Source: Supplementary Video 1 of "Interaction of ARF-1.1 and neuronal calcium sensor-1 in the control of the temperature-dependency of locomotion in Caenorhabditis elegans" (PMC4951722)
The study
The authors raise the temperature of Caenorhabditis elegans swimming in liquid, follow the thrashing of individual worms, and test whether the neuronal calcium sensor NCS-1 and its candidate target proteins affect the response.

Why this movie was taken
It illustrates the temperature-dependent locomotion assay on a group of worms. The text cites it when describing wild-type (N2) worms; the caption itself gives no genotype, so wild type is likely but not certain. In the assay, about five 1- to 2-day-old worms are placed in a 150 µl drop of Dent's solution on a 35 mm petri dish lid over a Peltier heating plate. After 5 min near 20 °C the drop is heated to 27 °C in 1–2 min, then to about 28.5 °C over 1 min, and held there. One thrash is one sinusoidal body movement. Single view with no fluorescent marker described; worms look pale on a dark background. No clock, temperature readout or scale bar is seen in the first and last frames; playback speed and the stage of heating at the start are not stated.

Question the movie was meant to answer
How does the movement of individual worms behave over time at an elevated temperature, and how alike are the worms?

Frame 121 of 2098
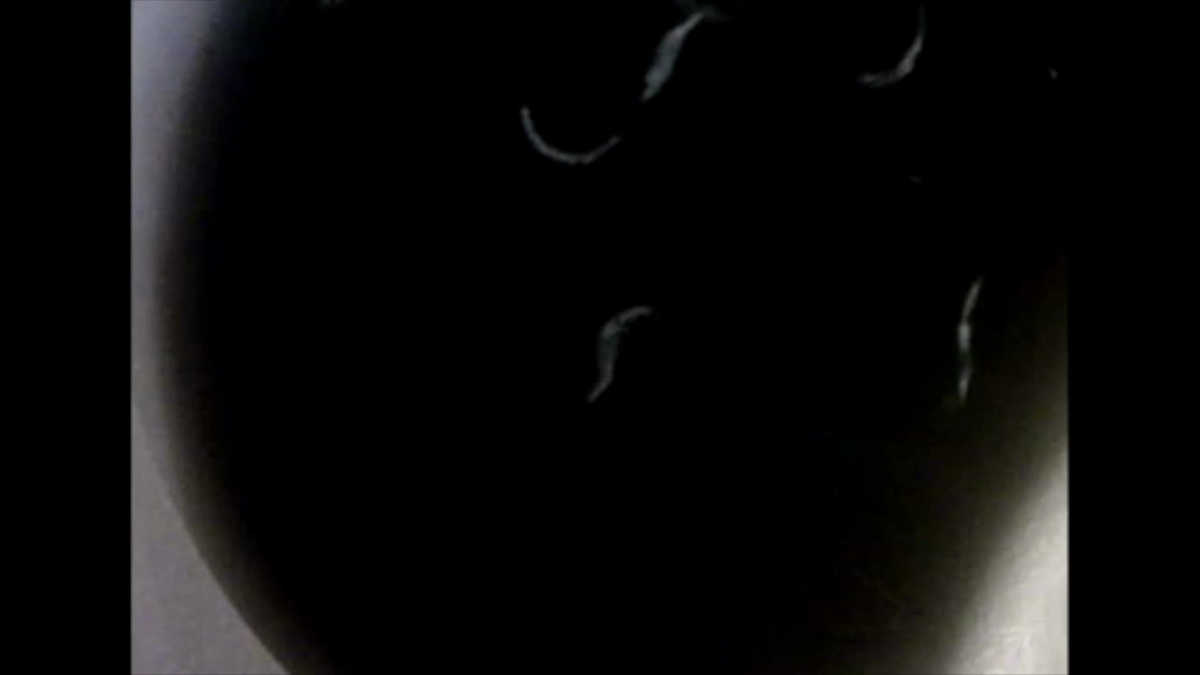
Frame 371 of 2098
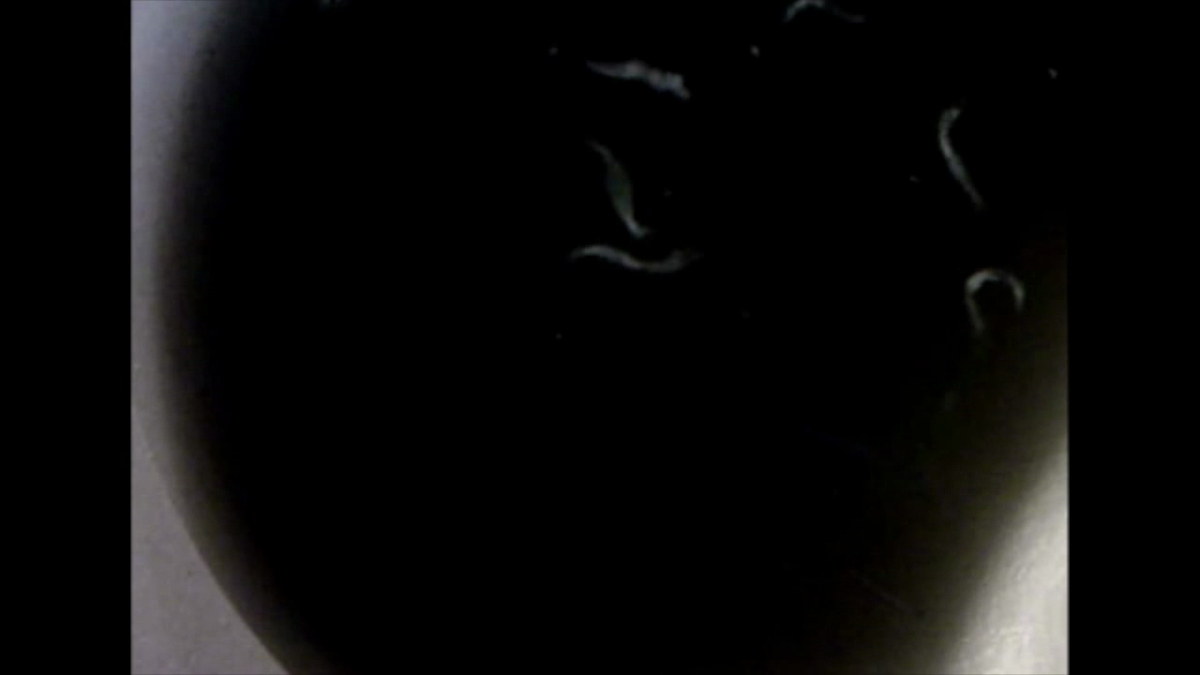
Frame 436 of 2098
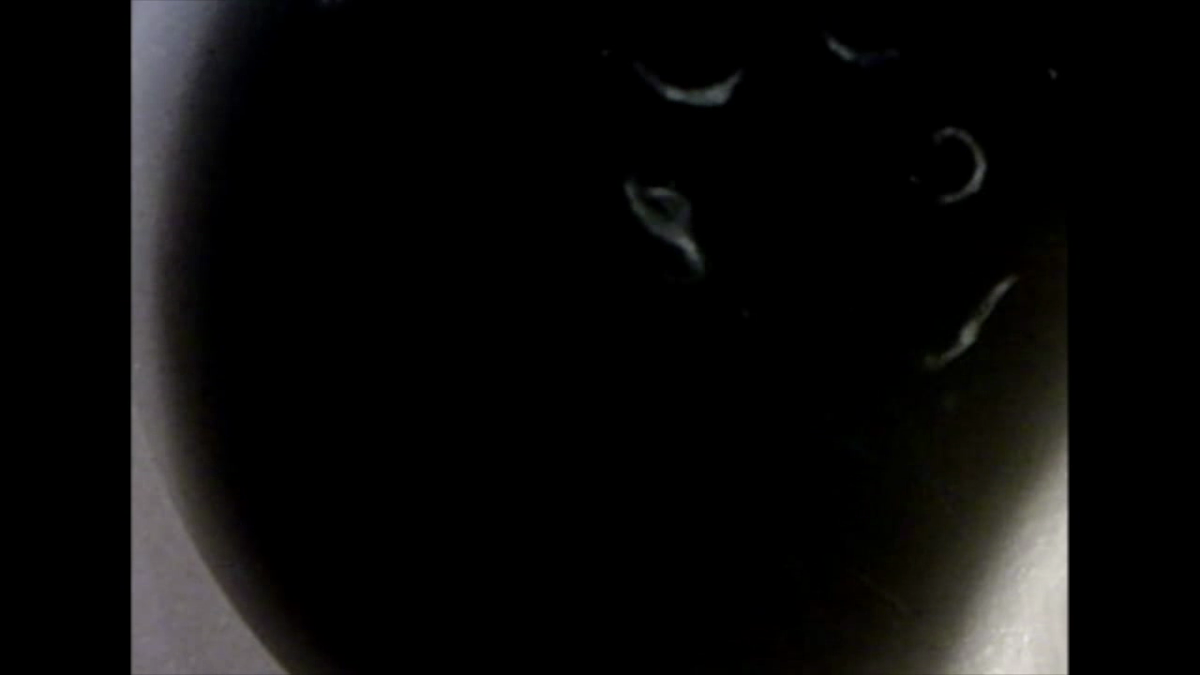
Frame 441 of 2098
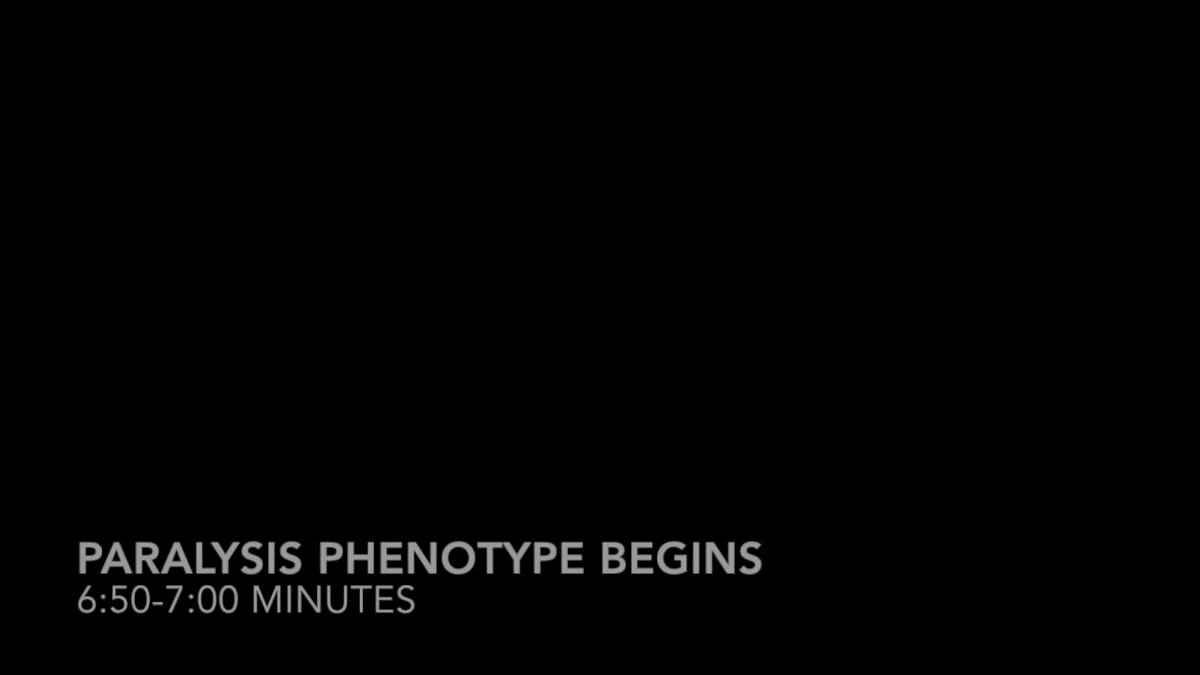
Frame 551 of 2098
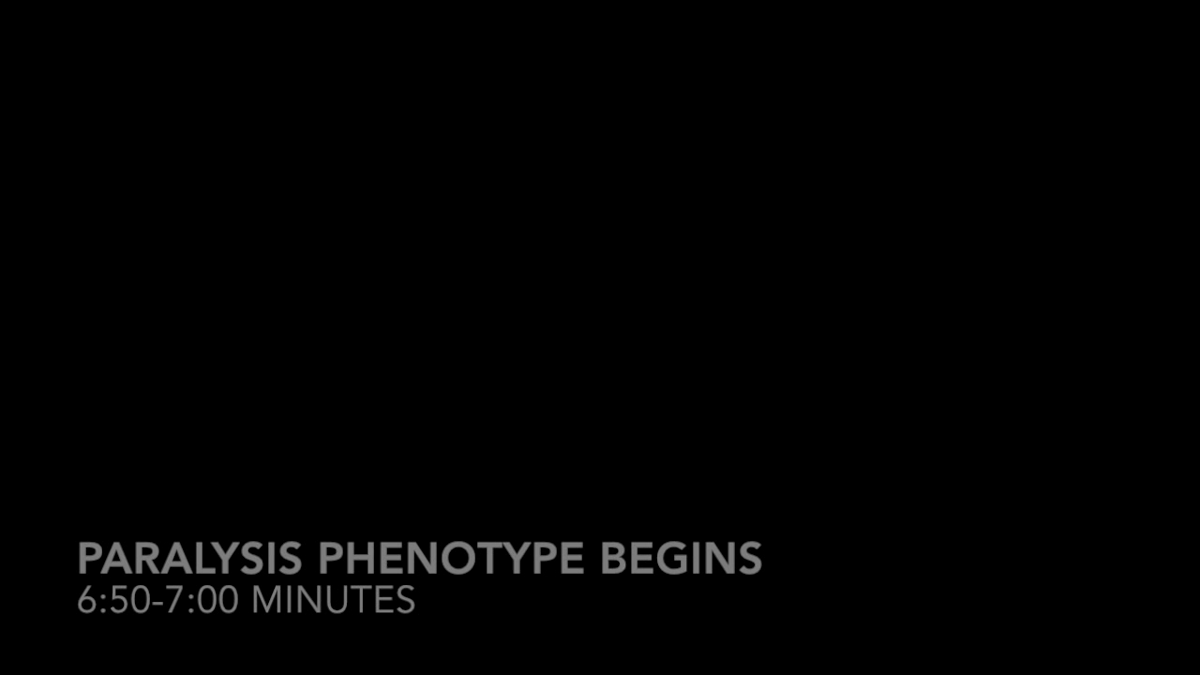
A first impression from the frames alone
Worms go from thrashing to near-complete stillness and back, as a reversible block of motor output. Seen: thrashing in the first clip, five of seven worms still or nearly still in the second, and all seven making side-switching bends by frame 1496. The cards put the second and third clips about twelve minutes apart. Established: the described protocol holds the drop near 28.5 C, and worms in liquid can also alternate spontaneously between swimming and quiescence. Inference: if the heat was still on, the circuit recovered during continued heating, which points to adaptation of excitability instead of damage. No temperature is shown, the gap is not filmed, and individual worms cannot be followed across the cuts.

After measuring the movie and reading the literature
Heated worms stop swimming, then restart
In one warmed drop five of seven worms were still or nearly still at about 7 minutes and all seven were bending about 13 minutes later, which the source paper itself reports and plots; the film adds only that restarting worms bend slowly at first.

The film cannot test two things the claim needs: it shows no temperature, and there is no matched drop held at 20 C. What follows is one drop.

The reader saw correctly. In the opening clip six of six worms in view move. In the second, three of seven change outline over a second no more than a speck of debris does, two more creep, one bends slowly and one swims. Even the stillest three shift slightly over ten seconds. In the third clip two worms swim fast from the start, five begin almost still or much slower, and all seven are bending by about frame 1496. Still and swimming worms share the same frames, so focus, editing or playback cannot explain it.

Whether heat was still on is answered by the paper, not the film. A thermocouple sat in the drop and resumption was scored at the elevated temperature. The timer starts at 27 C, so 0:00 is not a cool baseline.

The finding is the paper's own. The abstract calls it reversible paralysis, the Results cite this video for temporary recovery, and Fig. 1 plots 0 to about 86% paralysed, down to about a quarter to a third, then 100% at 80 minutes. Paralysis lasts longer at higher temperature, which speaks against plain spontaneous quiescence. Dependence on NCS-1 in AIY neurons favours a regulated stop. Adaptation of excitability is untested, and the renewed paralysis leaves room for damage.

One detail is not in the paper, which calls the paralysis all-or-none. Four of five restarting worms bent slowly before bending faster, and one stayed slow. Only one was tracked automatically right through, at 12, 12, 18, 30, 79 and 87 cycles a minute in successive five-second windows. Three were followed by eye through a tangle, and two of those reached only 36-67 a minute. Against a special restart phase, one worm in the opening clip was also slow, at 29 a minute, and the tangled worms touch each other and debris. A similar order, twitching and then swimming, is reported for worms roused by light from ivermectin paralysis.

Verdict: a real observation, already reported, with a minor detail resting on five worms. Continuous tracking of many separated worms through restart, with 20 C controls, would test it.

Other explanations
1. Spontaneous swimming-quiescence alternation in liquid, about 0.05 as main cause. For: quiescent bouts of minutes occur at 25 C (PMC2834598); no 20 C time-matched curve found. Against: paralysis goes from 0 to about 86% in 10 min and its duration rises with temperature. Heat could still act by promoting this state.
2. Recovery because the drop cooled, about 0.04. For: no readout on screen; small drop. Against: Methods state real-time monitoring and scoring at elevated temperature.
3. Thermal damage or direct muscle failure, about 0.1 as contributor to the first stop. For: longer paralysis at higher temperature, renewed paralysis of all worms. Against: fast thrashing returns in the same drop; ncs-1 in AIY controls it.
4. Editing, focus or playback artefact, under 0.02. Against: still and swimming worms share frames; debris control; consistent playback. The field shifted between clips 2 and 3, which affects only identity.
5. Physical contact or snagging, about 0.05 for some worms. For: several still worms lie near one another or a debris clump. Against: three of them restart and move away.
For the slow restart, contact or crowding is a stronger rival, about 0.25: the tangled worms touch one another and debris during slow bending. Against: the automatically tracked slow-to-fast worm bends slowly also after it has separated from its neighbour.

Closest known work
Nearest: PMC4951722 (source, opened): the same finding and film, with time course, temperature series and genetics. Left as new: only the slow-to-fast restart.
PMC3765893 (opened in passages): same group; N2 thrash less after 10 min at 28 C, ncs-1 null do not; single time point, no recovery in the passages read.
PMC2834598 (opened in passages): quiescence in liquid at 25 C, scored as fewer than 2 body bends per 5 s; no heat step.
PMC13110406 (opened in passages): ivermectin-paralysed worms twitch and then fully swim under blue or UV light; nearest for the slow restart, different cause.
PMC6745490 (opened, search words gave no match) and PMC12308320 (abstract only): stress-induced sleep following noxious heat or other damaging conditions.

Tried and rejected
Whole-frame difference as activity: swamped by compression noise and bright edges. Tracks of the drop edge and margins discarded as background (x near 154 or 1050). Merged-blob tracks at crossings gave false low rates (tracks 8 and 12). The large debris clump box in clip 3 missed it, so the still control rests on clip 2. Matching worms across cuts was not possible. 'Adaptation of excitability' was dropped as a conclusion because nothing measured tests it.

